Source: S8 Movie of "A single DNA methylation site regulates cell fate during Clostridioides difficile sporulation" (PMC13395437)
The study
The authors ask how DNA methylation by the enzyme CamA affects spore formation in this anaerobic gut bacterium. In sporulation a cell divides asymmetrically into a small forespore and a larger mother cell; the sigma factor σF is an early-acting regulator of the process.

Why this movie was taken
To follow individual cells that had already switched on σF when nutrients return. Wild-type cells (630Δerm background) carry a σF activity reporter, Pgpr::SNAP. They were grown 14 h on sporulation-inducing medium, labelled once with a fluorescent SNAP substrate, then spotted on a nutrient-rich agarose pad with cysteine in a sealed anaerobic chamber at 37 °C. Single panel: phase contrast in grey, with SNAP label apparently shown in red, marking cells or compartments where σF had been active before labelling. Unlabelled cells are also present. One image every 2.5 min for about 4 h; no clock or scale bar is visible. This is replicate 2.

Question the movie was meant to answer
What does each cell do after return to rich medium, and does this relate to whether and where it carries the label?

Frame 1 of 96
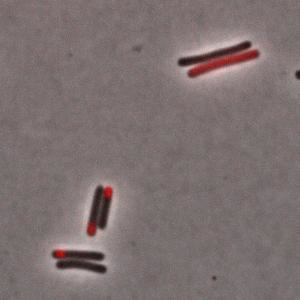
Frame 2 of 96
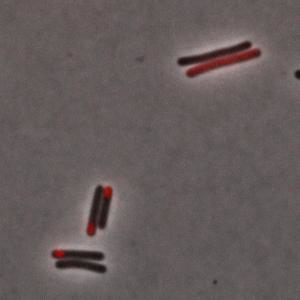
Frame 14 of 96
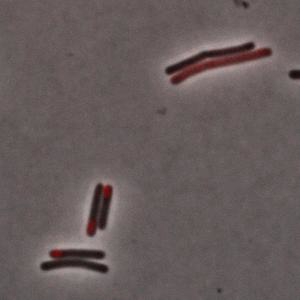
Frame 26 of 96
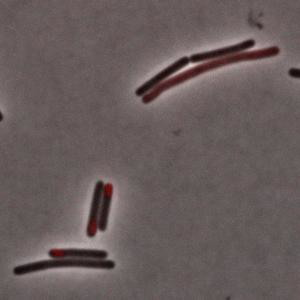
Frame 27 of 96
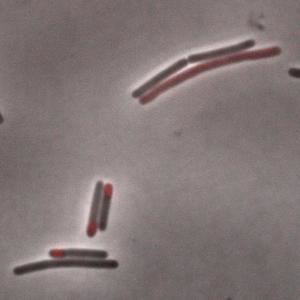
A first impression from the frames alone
A cell with whole-cell σF reporter history returns to repeated vegetative growth. Seen: label fills this rod from pole to pole with no brighter polar compartment. The rod elongates without visible lag, divides near mid-cell and its descendants keep dividing as the label fades. The three rods with end-confined label never divide. Established: in C. difficile this reporter type is normally forespore-confined. Inference: at least three origins are possible: early σF activity before septation, leaky promoter activity, or a polar septum that failed or reopened and let forespore SNAP mix into the whole cell. The last would make this a cell that backed out of sporulation after septation. The movie cannot choose between them.

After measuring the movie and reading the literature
Early whole-cell σF activity still allows regrowth
In two movies, all three C. difficile cells that had switched on the early spore-forming factor σF throughout the cell grew and divided when food returned, while none of four cells with σF confined to one end was seen to divide, which is what the source paper itself reports.

The observation is right. At frame 2 the upper labelled rod carries SNAP evenly with no brighter end, while three other rods carry it as a spot at one pole. In rich medium the evenly labelled rod lengthens from the start, doubling in about 64 min, with a rate that rises somewhat, so a small lag is not excluded. A gap opens at frame 36, about 88 min in, a little off the middle, and its descendants divide again by about frames 47-52. The fading is mostly dilution by growth.

Over the two SNAP movies, 3 of 3 whole-labelled rods grew and divided and 0 of 4 end-labelled rods divided. Only 2 of the 4 end-labelled rods reached a phase-bright body; the other two swelled at the labelled end but stayed dark, and one rod lengthened slightly. So 'did not divide' is seen for all four; 'completes a spore' is not. Two other movies opened carry no SNAP and cannot test this.

The first reader left three origins open. The deciding tests are a septum stain and genetic controls, and neither is in this movie. The movie only leans: the whole-labelled rod has about five times the label of any one end spot, whereas mixing one forespore's protein through the cell would conserve the total. The paper supplies the tests for the class. Membrane stain shows no completed septum in whole-labelled cells. A second σF reporter gives the same pattern, absent in Δspo0A and ΔspoIIE. The pattern persists without SpoIIP and SpoIID. Whole-labelled cells lack σE activity. 'σF on before septation' is therefore favoured for the class and inferred for these three cells. Why σF comes on early is less secure: spoIIE expression is higher in whole-labelled cells, but across WT replicates the comparison with forespore cells gives p = 0.11.

The finding is the paper's own. Fig 6 is titled 'Cells that activate σF in the predivisional cell can resume vegetative growth', and its top row marks this rod. The nearest other paper opened used the same reporter approach and saw no predivisional σF activity. Nothing in the handed claim is left as new.

One unreported lead: whole-labelled rods looked longer at first division than unlabelled neighbours. With three cells each and unequal starting lengths, it may be nothing.

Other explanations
(1) A septum that reopened and let forespore SNAP mix: about 0.07. Against: the whole-labelled rod in main has about 5 times the total label of each of three foci (61.9k versus 10.7-11.7k), while mixing one forespore's label would keep the total; the class persists without the septal hydrolases. Weakness: one cell against three foci, 8-bit blocky colour, unknown time since activation. (2) Leaky promoter or background label: about 0.03. Against: no SNAP signal in Δspo0A with the same reporter, none in Δspo0A or ΔspoIIE with the second, and unlabelled neighbours in the same frame. Missing: sigF mutant with this reporter, not seen. (3) Display, bleaching or focus artefact as the source of regrowth: below 0.01.

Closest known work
PMC13395437 (source, opened): same movie, same cell, same claim. Nearest other paper opened: PMC3789829 (C. difficile, 2013): same Pgpr-SNAP approach in 630Δerm; it found no σF activity in predivisional cells and did not test regrowth; it cites σF activity before septation in C. acetobutylicum and C. perfringens. PMC5104909 (B. subtilis, opened): regrowth after abandoned sporulation, but after polar septation; summarises Dworkin and Losick 2005 and Narula 2012. PMC11237016 (opened): whole-sporangium SNAP for toxin genes, not σF regrowth. PMC4125091, PMC4714977, PMC10990147 seen only in search results. What is left as new over the source paper: nothing for the claim handed to me.

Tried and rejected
A hidden polar compartment: none in the label profile; the same red map shows the polar foci clearly. Fading as bleaching: total label in the rod nearly kept, though the foci do lose label, so bleaching is not zero. A growth lag: no stall, but the rate rises with time. A reopened septum by label total: disfavoured, not excluded. Automatic rod segmentation merged touching rods, so lengths come from traced paths with hand-placed ends. Longer length at first division: suggestive only. That end-labelled cells complete sporulation: seen to the phase-bright stage in only 2 of 4.

